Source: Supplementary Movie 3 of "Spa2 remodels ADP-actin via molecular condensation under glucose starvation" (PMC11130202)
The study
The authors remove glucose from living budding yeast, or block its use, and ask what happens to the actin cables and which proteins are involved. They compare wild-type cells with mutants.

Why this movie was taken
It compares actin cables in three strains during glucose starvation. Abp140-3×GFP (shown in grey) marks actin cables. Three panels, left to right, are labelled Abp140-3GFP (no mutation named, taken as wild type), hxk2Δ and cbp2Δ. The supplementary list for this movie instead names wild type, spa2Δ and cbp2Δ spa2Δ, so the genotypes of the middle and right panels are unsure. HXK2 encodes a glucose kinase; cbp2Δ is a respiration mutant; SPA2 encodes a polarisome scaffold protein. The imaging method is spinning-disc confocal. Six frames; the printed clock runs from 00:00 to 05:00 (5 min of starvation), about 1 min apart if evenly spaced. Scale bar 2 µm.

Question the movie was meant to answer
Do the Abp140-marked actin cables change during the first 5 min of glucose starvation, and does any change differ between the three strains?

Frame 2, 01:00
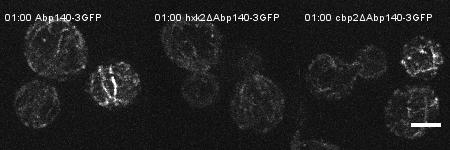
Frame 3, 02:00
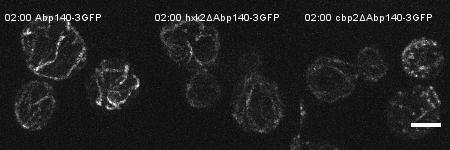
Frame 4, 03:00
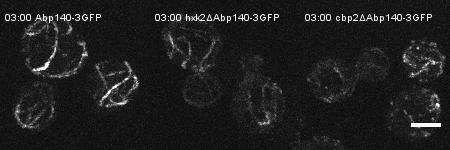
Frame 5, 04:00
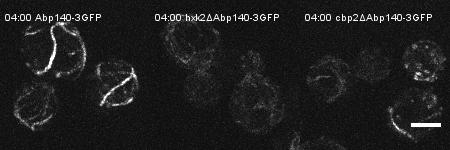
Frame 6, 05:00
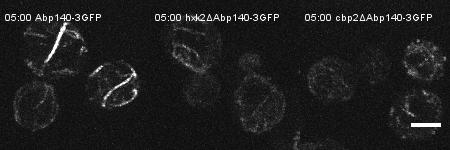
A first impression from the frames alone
Heavy bundling comes before stabilisation: the first bright cables vanish, a later cable lasts. Seen: two thick cables that converge toward one side of the cell appear at 01:00 and are replaced at 02:00 by dimmer loops and strands. A diagonal cable then forms by 03:00 and keeps nearly the same course at 04:00 and 05:00. Known: yeast cables normally turn over within about a minute. Inference: gathering filaments into a thick, Abp140-rich bundle does not by itself make it last. A second change between 02:00 and 03:00, perhaps less severing or disassembly as ATP falls, may be needed. The order argues against a simple 'thicker means more stable' account.

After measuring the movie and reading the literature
Starved yeast cables brighten before they settle
In one of two scorable wild-type yeast cells losing glucose, the first bright actin cables were gone from their place a minute later while equally bright later ones stayed put; in related cells early bright cables mostly survived but shifted sideways before settling.

Against a wide claim first: only 1 of 2 scorable wild-type cells behaves as the reader described, and in comparison cells the effect mostly disappears once cables are allowed to move sideways (4 of 8 cells, p = 0.18-0.24).

When yeast lose glucose, actin cables brighten and become stable within minutes, and bundling is thought to give the stability. The reader saw a cell whose first bright cables disappeared while a later one lasted. In that cell the pixels agree. At 01:00 it has two bright cables; at 02:00 the brighter one's course is back to its starting level (peak 220 to 57), although it outshone the diagonal that lasts from 03:00 to 05:00 (178-194). Ridge pixels refound a minute later go 0.15, 0.21, 0.41, 0.74, 0.69, the first two at chance, with equal ridge strength at 01:00 and 03:00. Eight of eight analysis settings agree, including 6 px sideways tolerance (0.55 against 0.53 by chance, later 0.86). Rotation in the plane does not explain it; rolling in depth is unlikely, given 7.5 um stacks, but not excluded.

The neighbouring wild-type cell goes the other way (0.64 to 0.40), and late persistence in the panel falls back at 04:00-05:00. In spa2(1-535) cells, which respond like wild type, 6 of 6 hold their pattern better late than early (3 under glucose starvation, 3 under 2-DG), but none loses its early bright cables. With the two wild-type cells that is 7 of 8, p = 0.055. Since tolerance for sideways movement removes most of it, these cables chiefly shift and then settle.

So the seen part is narrow: brightness comes early, and staying in place comes a little later, with outright loss in one cell. Brightness still matters, since at 03:00-04:00 brighter ridges persist better (0.17 to 0.90). The cause is untested. Crosslinks maturing on the filaments would fit the authors' nucleate, wet, crosslink model; weaker severing would too, as losing Aip1 lengthens the life of cofilin-decorated cables; so would motors stopping. One-minute frames cannot tell a dismantled cable from a displaced one, and no ATP, cofilin or Spa2 signal is present.

The source paper, the nearest one opened, plots cable intensity at 5 and 30 min only and joins bundling with stabilisation. What remains new is the minute-by-minute comparison of brightness with persistence. Xu & Bretscher 2014 could not be opened and may already contain it. Stacks every few seconds in many wild-type cells would decide.

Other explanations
1. Early cables disassembled and new ones made, with bundling alone not protective (the reader's account; 20%). For: cell C stays at chance with 6 px tolerance; its signal falls. Against: 0 of 6 spa2(1-535) cells lose their bright cables.
2. Focus loss or 3D rolling in cell C (12%). For: signal and area drop at 01:00-02:00. Against: stated 7.5 um stacks exceed the roughly 4 um cell; neighbours do not dim at that step. The movie legend does not confirm projection.
3. Chance or cell-to-cell variation (13%). For: 1 of 2 WT cells, cell A opposite, p = 0.055. Against: cell C holds in 8 of 8 settings; 6 of 6 spa2(1-535) cells rise, though not after sideways tolerance.
4. Brighter means more stable (contributor, not exclusive). For: within 03:00-04:00 persistence rises with strength, 0.17, 0.34, 0.57, 0.90 (WT panel). Against as the whole story: matched-strength persistence still changes with time.

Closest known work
Nearest opened: PMC11130202, the source paper. Same: rapid bundling, stabilisation, ordered nucleate-then-crosslink model. Left as new: persistence against brightness minute by minute, with 1 WT cell losing early bright cables.
PMC10949937 (opened, passages): larger fascin bundles resist cofilin in vitro; different crosslinker, no starvation.
PMC5014199 (opened, passages): cables and patches turn over in 10-20 s, cable estimate 5-10 s; cofilin-decorated cables in aip1 deletion last about 59 s. Not starvation.
PMC5349148 (opened, passages): live Abp140-GFP cables remain at 80 min without glucose; no minute-scale tracking of single cables.
Xu & Bretscher 2014, Curr Biol (not opened, not found by search; cited in PMC5349148): title reports myosin V immobilised on stabilised cables after glucose loss. It may already contain the settling time course, so novelty is provisional.

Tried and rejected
In-plane rotation or drift of an unchanged network in cell C. Panel-wide brightness change. Thickness as a measured quantity. Strict rule that early bright cables vanish: 1 of 8 cells only. Sharp switch at 02:00-03:00: cell C is intermediate (0.41) and other cells graded.
Robustness: base 7/8 p 0.055; threshold 25, 6/7 p 0.028; threshold 30, 5/5 p 0.062; tolerance 1 px 7/8 p 0.078; tolerance 4 px 4/8 p 0.18; 6 px 4/8 p 0.24; shift 0-1 px 7/8 p 0.055; finer ridge scale 8/8 p 0.008. Eight settings tried, so the best p is not to be quoted alone. Cell A falls in most settings (0.64 to 0.40) and rises only with the finer scale (0.33 to 0.43). In the WT panel the 04:00-05:00 persistence drops back (25-40 bin 0.57 to 0.33; strongest 0.90 to 0.62). First persistence script failed.

